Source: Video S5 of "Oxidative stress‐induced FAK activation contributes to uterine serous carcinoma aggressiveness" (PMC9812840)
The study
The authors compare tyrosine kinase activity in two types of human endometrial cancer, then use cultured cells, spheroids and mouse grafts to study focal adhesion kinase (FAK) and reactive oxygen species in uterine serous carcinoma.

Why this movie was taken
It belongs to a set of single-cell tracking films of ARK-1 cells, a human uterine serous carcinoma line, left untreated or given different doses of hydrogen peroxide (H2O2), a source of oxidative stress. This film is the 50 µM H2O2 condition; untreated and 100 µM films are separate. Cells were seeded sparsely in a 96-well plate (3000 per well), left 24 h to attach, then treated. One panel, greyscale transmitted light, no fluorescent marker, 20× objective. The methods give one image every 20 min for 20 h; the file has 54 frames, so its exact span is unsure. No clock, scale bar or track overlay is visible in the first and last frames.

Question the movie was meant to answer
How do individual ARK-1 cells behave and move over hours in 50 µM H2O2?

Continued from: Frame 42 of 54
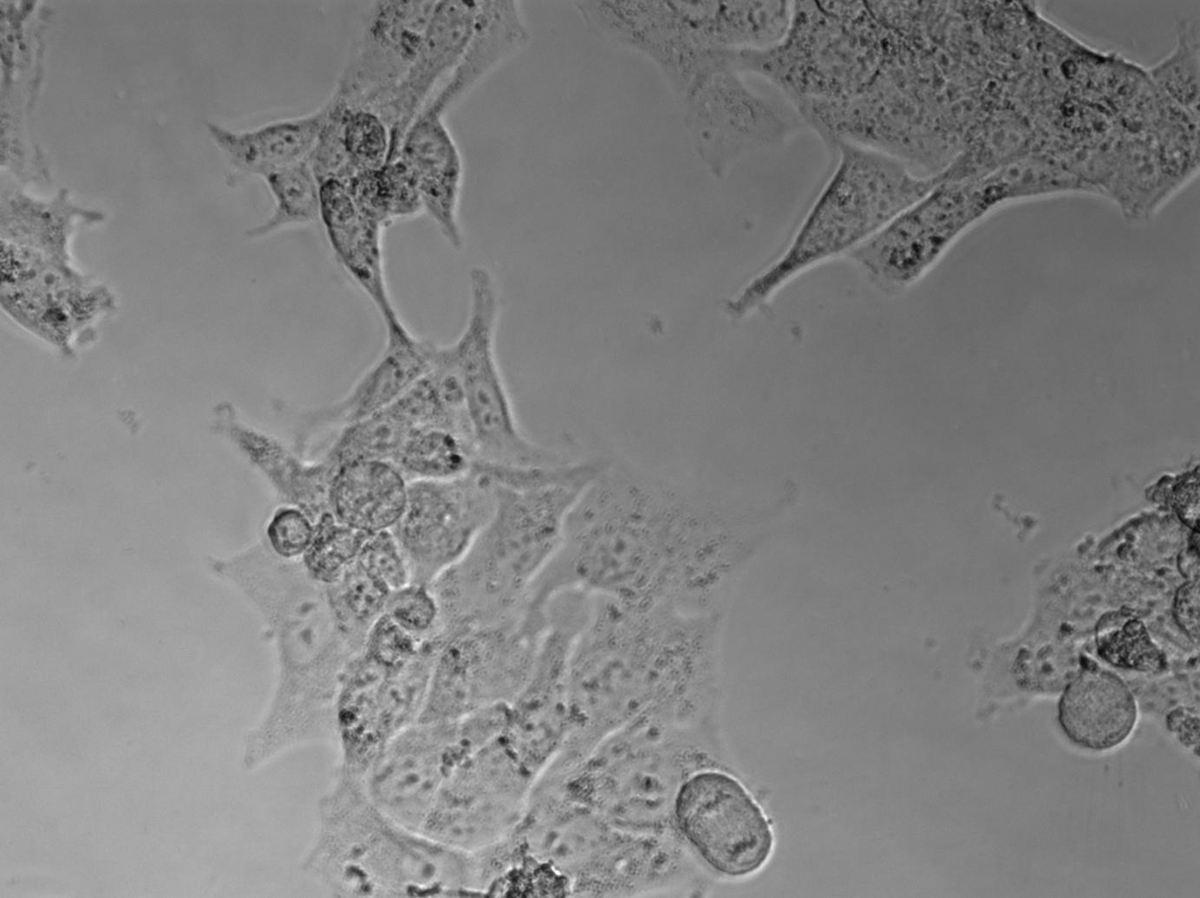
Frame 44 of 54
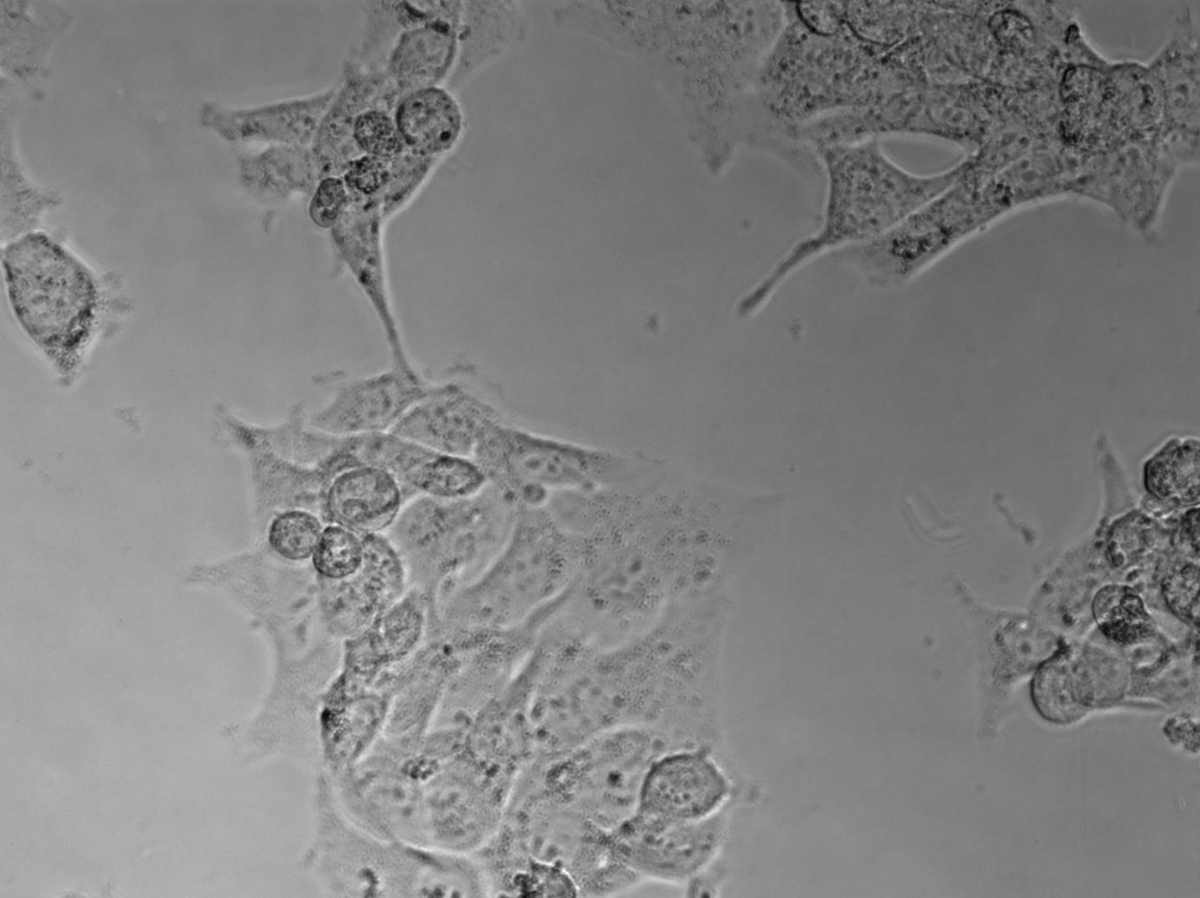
ARK-1 cells are finishing mitosis and regaining grip. The oval cell at the lower island cleaved into two rounded daughters within one frame, confirming my anaphase reading. One frame later both are flattening, the lower one faster, so actomyosin ring closure, cortical relaxation and integrin re-adhesion follow quickly here. The spherical cell at the right-edge cluster became two overlapping bodies over the same interval, which favours division over simple detachment, although I saw no clear furrow. If these two are the sisters, they have run their cycles in step.

Tension is still reshaping interphase cells. The column at the bridge's foot withdrew its tall process within one frame, and flat cells then spread there along the island's upper edge; the bridge itself held. At the left edge, a cell pulled in its ragged margin and became compact, leaving fine traces that are probably retraction fibres. In the upper-left island, a tapered cell rounded up, perhaps entering mitosis. A hole opened behind the tapered cell of the upper-right group as its outer process thinned, probably because contractile pull parted their contact.

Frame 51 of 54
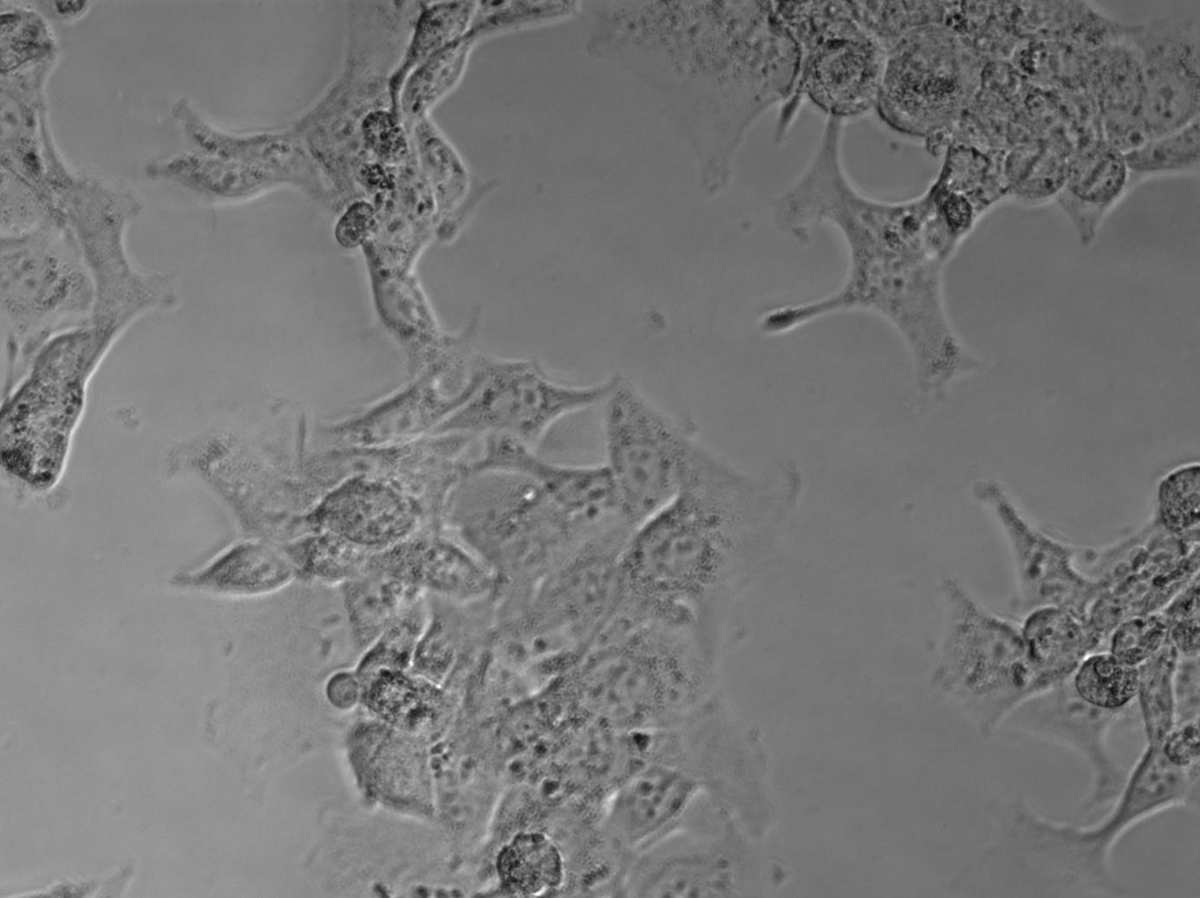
ARK-1 cells are completing division, migrating and pulling contacts open, while one cell shows the strongest signs of death so far. The lower island's daughters flattened within about two frames. The small paired cells at the central island's left edge, daughters of the cell that blebbed so strongly earlier, also lost their roundness, and the outer one became a spindle with an outward point, showing renewed polarity.

Just below them, an angular granular cell rounded within three frames, stayed spherical, then abruptly collapsed into a dark, irregular body with one smooth bleb. Condensation plus blebbing suggests apoptosis, but the earlier blebbing cell recovered and divided, so this one's fate is open.

The thin bridge thickened as a cell body moved into it, so it probably serves as an adhesive track as well as a tensioned tether. The left-edge compact cell travelled about its own length while flat cells followed behind it. The upper-right group heaped into rounded cells, leaving its tapered cell branched and held by narrow connections, as expected if contractility outpulls contacts. The right-edge cluster instead spread long processes.

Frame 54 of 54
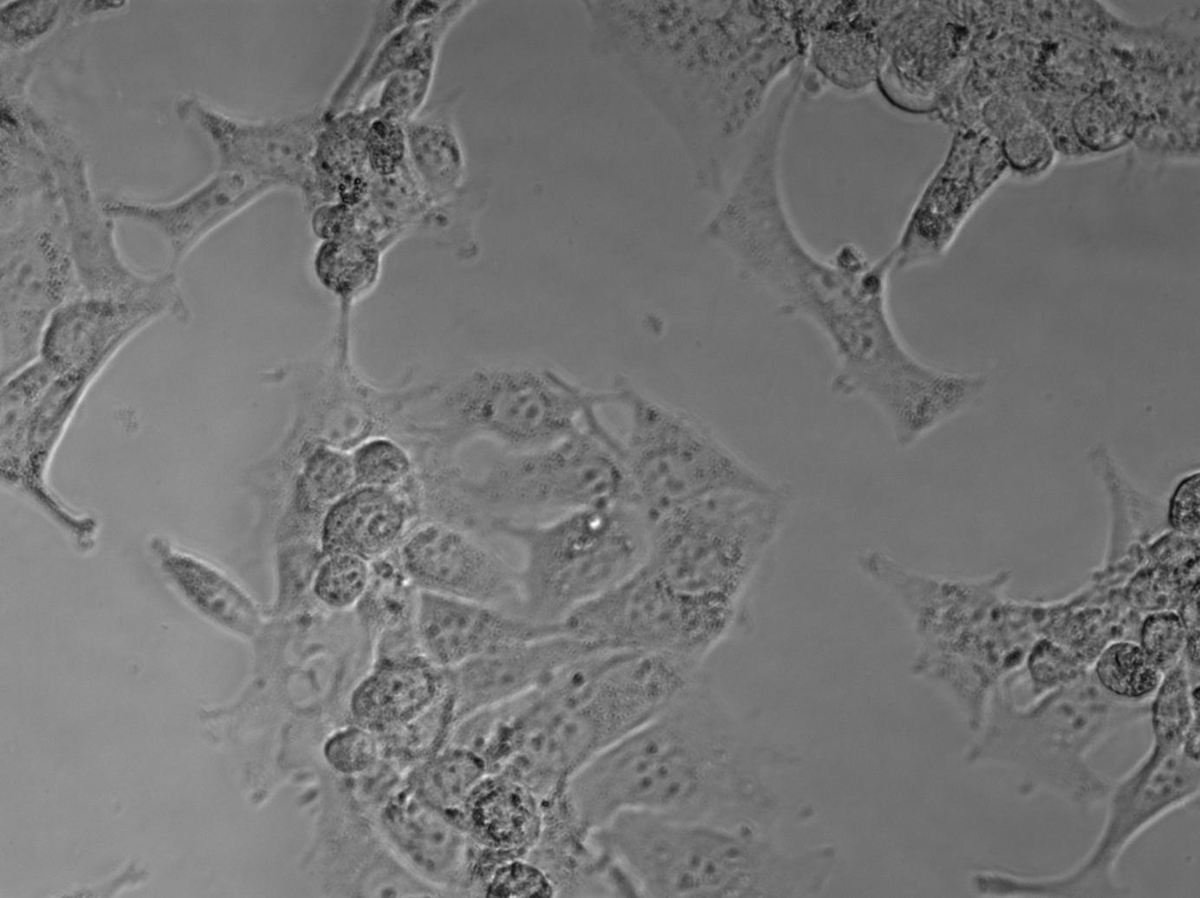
ARK-1 cells are still contracting, crawling and probably dividing as the film ends, so 50 µM H2O2 has not arrested this population. The dark, blebbed cell at the central island's left edge became two rounded bodies within one frame, and a granular oval cell with a smooth round neighbour now lies there. My apoptosis reading is therefore weakened: polar blebbing during cytokinesis fits better, though overlap hides the lineage. Just above, a newly rounded cell gave way to two side-by-side bodies, again probably division. The spindle-shaped daughter beside them stretched clear of the island, keeping only a thin rear strand, so a descendant of the strongly blebbing cell is now moving out.

The cell in the bridge flattened briefly, then rounded and withdrew to the upper-left island, leaving a taut thread, probably as rear adhesions resisted actomyosin pull. That island's forked process meanwhile extended to touch the left-edge group. The left-edge migrant re-spread and grew a thin, club-tipped process.

The upper-right tapered cell lost its side branch and now hangs by narrowed contacts. Only the untreated and 100 µM films can show what peroxide changed.

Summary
ARK-1 cells cycle between gripping and letting go. Actin protrusion and new adhesions, presumably integrin-based with FAK signalling, flatten them; actomyosin contraction rounds them up or pulls in their rears. At a nominal 20 min per frame, times run from the first frame, not from treatment.

Early on (0–5 h, frames 1–15), flat cells and small islands coexisted with rounded cells, several of which respread. The solitary lower cell divided and its daughters flattened within about an hour; a central-island cell probably divided alongside. By 7–9 h (frames 22–29), contracted cells had respread, a solitary cell crawled, and the central and lower islands merged. From 10 h (frame 30), tension thinned the bridge to the upper-left island, yet it held. Rounding became commoner around 12–13 h (frames 36–41). The lower cell's two daughters then rounded in the same frame; one showed anaphase and cleaved around 14 h (frames 41–43), and the other probably divided too. By 17–18 h (frames 51–54), cells still migrated and probably divided, while the upper-right and right-edge groups held heaped, rounded cells beside stretched ones. I confirmed no death.

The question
The movie answers this partly. In 50 µM H2O2, ARK-1 cells stay motile, adhesive and able to divide for most of a day, but individuals differ. A few crawl, including the left-edge cells (frames 15–29 and 44–54); many others, mostly in islands, change shape, pull and respread more than they travel (frames 15–41). Division recurs through the film, most clearly at frames 3–11, 30–34, 36–41 and 41–44.

Rounding, division, respreading and crawling are also visible in the untreated film, and division and stretching in the 100 µM film, so these behaviours are not specific to this dose. One field per film, with different crowding, cannot show whether peroxide changes speed, persistence or death rate; that needs tracks from many cells and a death marker.

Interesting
First, one cell beside the central island blebbed strongly, became a smooth sphere, reattached and then appeared to divide; one daughter moved off as a spindle (frames 14–54). Its cortex must have been rebuilt, so blebbing alone should not be scored as death. I am fairly sure of the lineage, unsure of the cause. In melanoma, blocking blebs prevented resistance to detachment-induced death (discussed in PMC10753850), so blebbing here could be protective. Caspase dyes with an actin reporter, with and without bleb inhibition and peroxide, would test it.

Second, the solitary cell's daughters rounded together about 35 frames after their mother cleaved. Sisters with matched cycles are known in leukaemia cells, whose cycle averaged about 20 h (PMC6303304). The 12 h here looks short, so either these cells cycle fast or frames are more than 20 min apart. Synchrony is likely, though the right-hand sister is partly hidden by its neighbours. A nuclear reporter with verified timing would settle both and show whether peroxide desynchronizes sisters.

Third, the cellular bridge between islands thinned, persisted, and later took in a cell body that withdrew to the upper-left island (frames 30–54). It could act as both tether and track. Persistence is clear; function is a guess. Laser cutting would reveal tension by recoil; membrane labelling would show which cells form it.

